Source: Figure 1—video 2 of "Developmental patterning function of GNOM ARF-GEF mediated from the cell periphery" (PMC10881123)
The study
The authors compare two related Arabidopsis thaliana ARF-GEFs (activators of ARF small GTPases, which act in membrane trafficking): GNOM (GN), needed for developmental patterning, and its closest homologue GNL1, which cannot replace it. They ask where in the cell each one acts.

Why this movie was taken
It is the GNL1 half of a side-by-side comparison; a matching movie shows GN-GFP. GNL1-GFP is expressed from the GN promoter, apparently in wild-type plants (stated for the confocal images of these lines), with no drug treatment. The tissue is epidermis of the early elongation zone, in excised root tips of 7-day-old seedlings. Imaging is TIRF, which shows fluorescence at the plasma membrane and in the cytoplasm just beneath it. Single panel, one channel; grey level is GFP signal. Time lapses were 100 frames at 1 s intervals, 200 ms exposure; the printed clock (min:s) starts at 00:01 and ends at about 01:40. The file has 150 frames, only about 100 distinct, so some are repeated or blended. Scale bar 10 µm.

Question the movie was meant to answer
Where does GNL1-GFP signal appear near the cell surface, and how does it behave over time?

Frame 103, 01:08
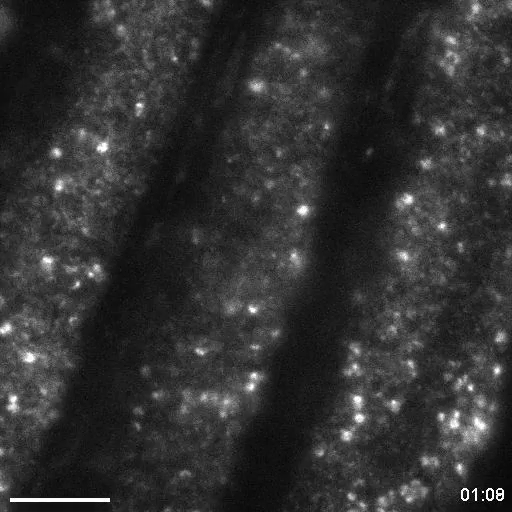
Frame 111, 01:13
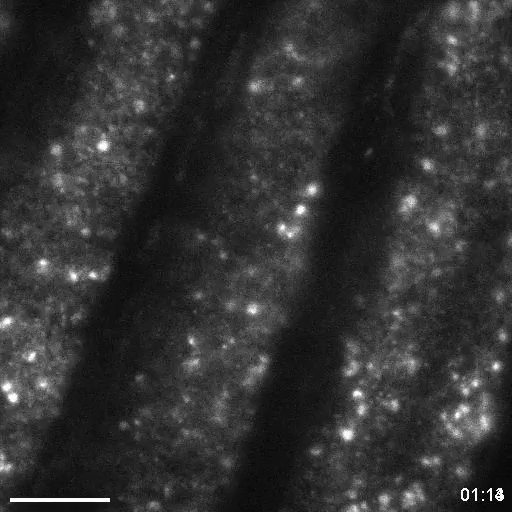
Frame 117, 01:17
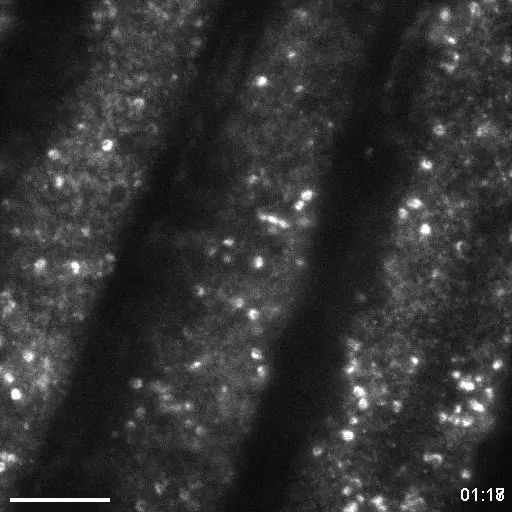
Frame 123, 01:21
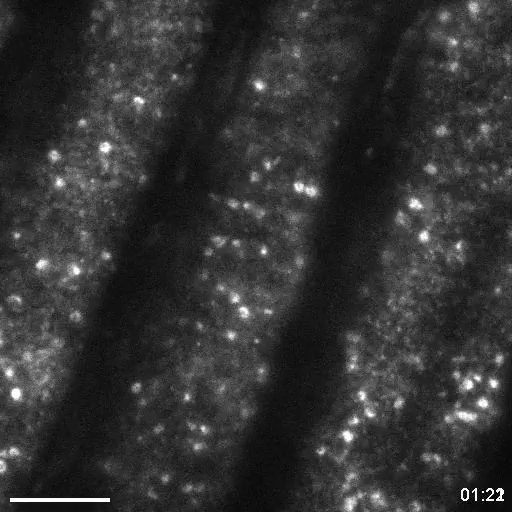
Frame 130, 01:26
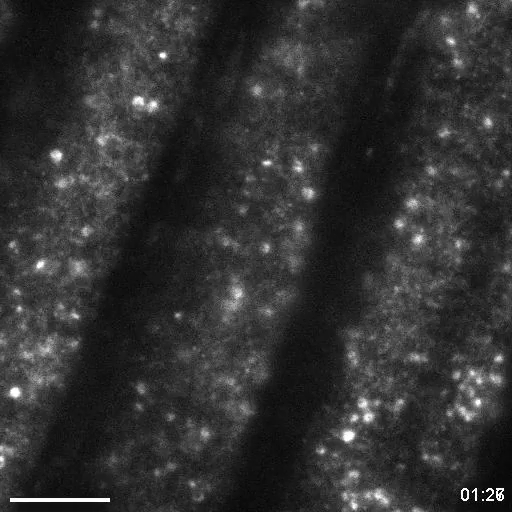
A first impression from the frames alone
Golgi-like GNL1 bodies line up in rows across the cell, sometimes as two near-parallel rows. Seen: most earlier runs go along the file. At about 01:08 a row of bodies crosses the lower cell. From 01:17 to 01:22 a beaded bar spreads into a transverse row, with a second, roughly parallel row a few micrometres below it. The rows disperse within seconds. Established: cortical microtubules in elongating root cells are typically transverse, while thick actin bundles often run lengthwise. Inference: the bodies may be following or pausing along transverse cortical elements (microtubules, fine actin or transverse ER strands), so the notes' actin-only reading may be incomplete.

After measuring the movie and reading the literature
Golgi cluster strings out crossways in a root cell
Once, in one of three root cells, a bright clump of Golgi-like bodies moved sideways across the cell for about ten seconds and strung out into a row of about four spots, but crossways rows are no more common than chance and runs along the cell are several times commoner than runs across it.

The needed tests, actin and microtubule markers or drug treatment, cannot be run on these movies, and the tests that could be run went against a general habit of lining up. What remains is one real event: a moving string of Golgi-like bodies, once, in one of three cells.

At about 01:13 to 01:24 a bright clump at the right flank of the middle cell elongates into a bar and then about four beads on a line perpendicular to the cell's long axis. A kymograph shows one continuous slanted band. Read by hand, the front moves at 1.2-1.5 µm/s and the rear at about 0.4 µm/s, so a ~1.5 µm clump becomes a ~5 µm row; automatic tracks give lower means, 0.43-0.81 µm/s. Brightness is roughly held during early elongation, then falls. Exposures are independent, so the beads are not double images. A refocus at frame 117 sharpens them, but the bar was already moving.

The other rows are weaker. The second is a few separate bodies, one drifting slowly the opposite way before parking. The lower row near 01:08 is oblique and lasts some 3 s.

Transverse rows of four or more occur in 12 of 100 exposures of the middle cell, against 14-22 when bodies are scattered by the cell's own density; the test does find the visible row. Only 21 of 143 directed tracks run within 25 degrees of transverse, about half an even share, and along outnumbers across in three of three cells. Not everything agrees. Close neighbours show a transverse excess in the middle cell at two of three thresholds; it nearly vanishes without this period, but the last ten seconds still show it. Part of the lengthwise peak comes from cell shape, since shuffled frames show it too, and some step measures in the side cells are near isotropic.

What guided the string is untested. Fast, uneven movement suits actin-myosin, stop-and-go Golgi transport. Microtubules might still have held the rear: Golgi membrane anchored on microtubules is stretched by actomyosin in hypocotyl cells, but there the tail end is anchored and here it also moves. A flowing strand is possible.

Figure 1 and its supplement 2 identify these bodies as Golgi and show their moving traces; the passages read do not mention rows, run direction or cytoskeleton. The two other root movies measured resolve too few Golgi bodies to test repetition. I judge this a single, modest case of known Golgi motility.

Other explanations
(a) Motor transport along cortical microtubules, ~5%. For: perpendicular geometry, transverse pair excess in the middle cell. Against: fast front; directed runs show no transverse peak in 3 of 3 cells.
(b) Pausing or tethering on transverse microtubules, including a Golgi membrane pulled out from a microtubule anchor, ~10%. For: brightness roughly held while the clump elongates, small beads, slow rear. Against: the rear also moves; the clump is bigger than one Golgi body; that paper saw no tails with SYP32, an ordinary Golgi marker.
(c) Cytoplasmic strand, ER flow or local swirl, ~12%. For: opposite drift in adjacent rows. Against: nearby bodies stay parked. Not excluded.
(d) Artefact (blending, drift, refocus) for the moving bar, <3%; refocus does enhance visibility.
(e) Chance alignment: likely for the second and lower rows, unlikely for the continuous moving bar.

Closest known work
PMC10656550 (opened by passages), nearest: Golgi moves along actin; in hypocotyl and petiole cells a Golgi patch anchored on a cortical microtubule is stretched into a tail that ruptures. Same: a Golgi-labelled object elongates at the cortex with its front running ahead. Differs: GFP-STL2 with cytoskeletal markers and an anchored tail; here a clump becomes beads, both ends move, no markers.
PMC3402901 (opened by passages): review; actin-myosin stop-and-go Golgi movement with microtubules proposed for pausing. It already holds the reader's microtubule-pausing idea; no transverse rows in the passages read.
PMC13680970 (opened by passages): myosin-driven, partly coupled organelle movement in tobacco leaf; microtubule anchoring reduces motility.
PMC6002977, PMC3853581 (abstract openings only): cortical microtubule orientation in Arabidopsis root zones.
Akkerman et al. 2011 (Golgi motility and cortical actin), cited in checks, was not found by search and not read.
Left as new: only one unlabelled instance of a GNL1 cluster stringing out across a root epidermal cell.

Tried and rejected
Frame blending as a source of doubled beads (rejected). First row-count script crashed; a smooth-density version returned no output and was re-run smaller. The first null re-samples stationary bodies and so inflates rows; the second is smoother; neither gives a transverse excess. A general transverse-alignment claim from pair angles was rejected because it varies with threshold, is weak or absent in cell 3 and nearly vanishes in the middle cell without src ~64-86, though src 91-100 keeps a small-sample excess. Brightness-spread values after src 80 include other bodies at the right edge, so row length came from peaks. Coherent moving strings were found by eye; no systematic search for others was made.

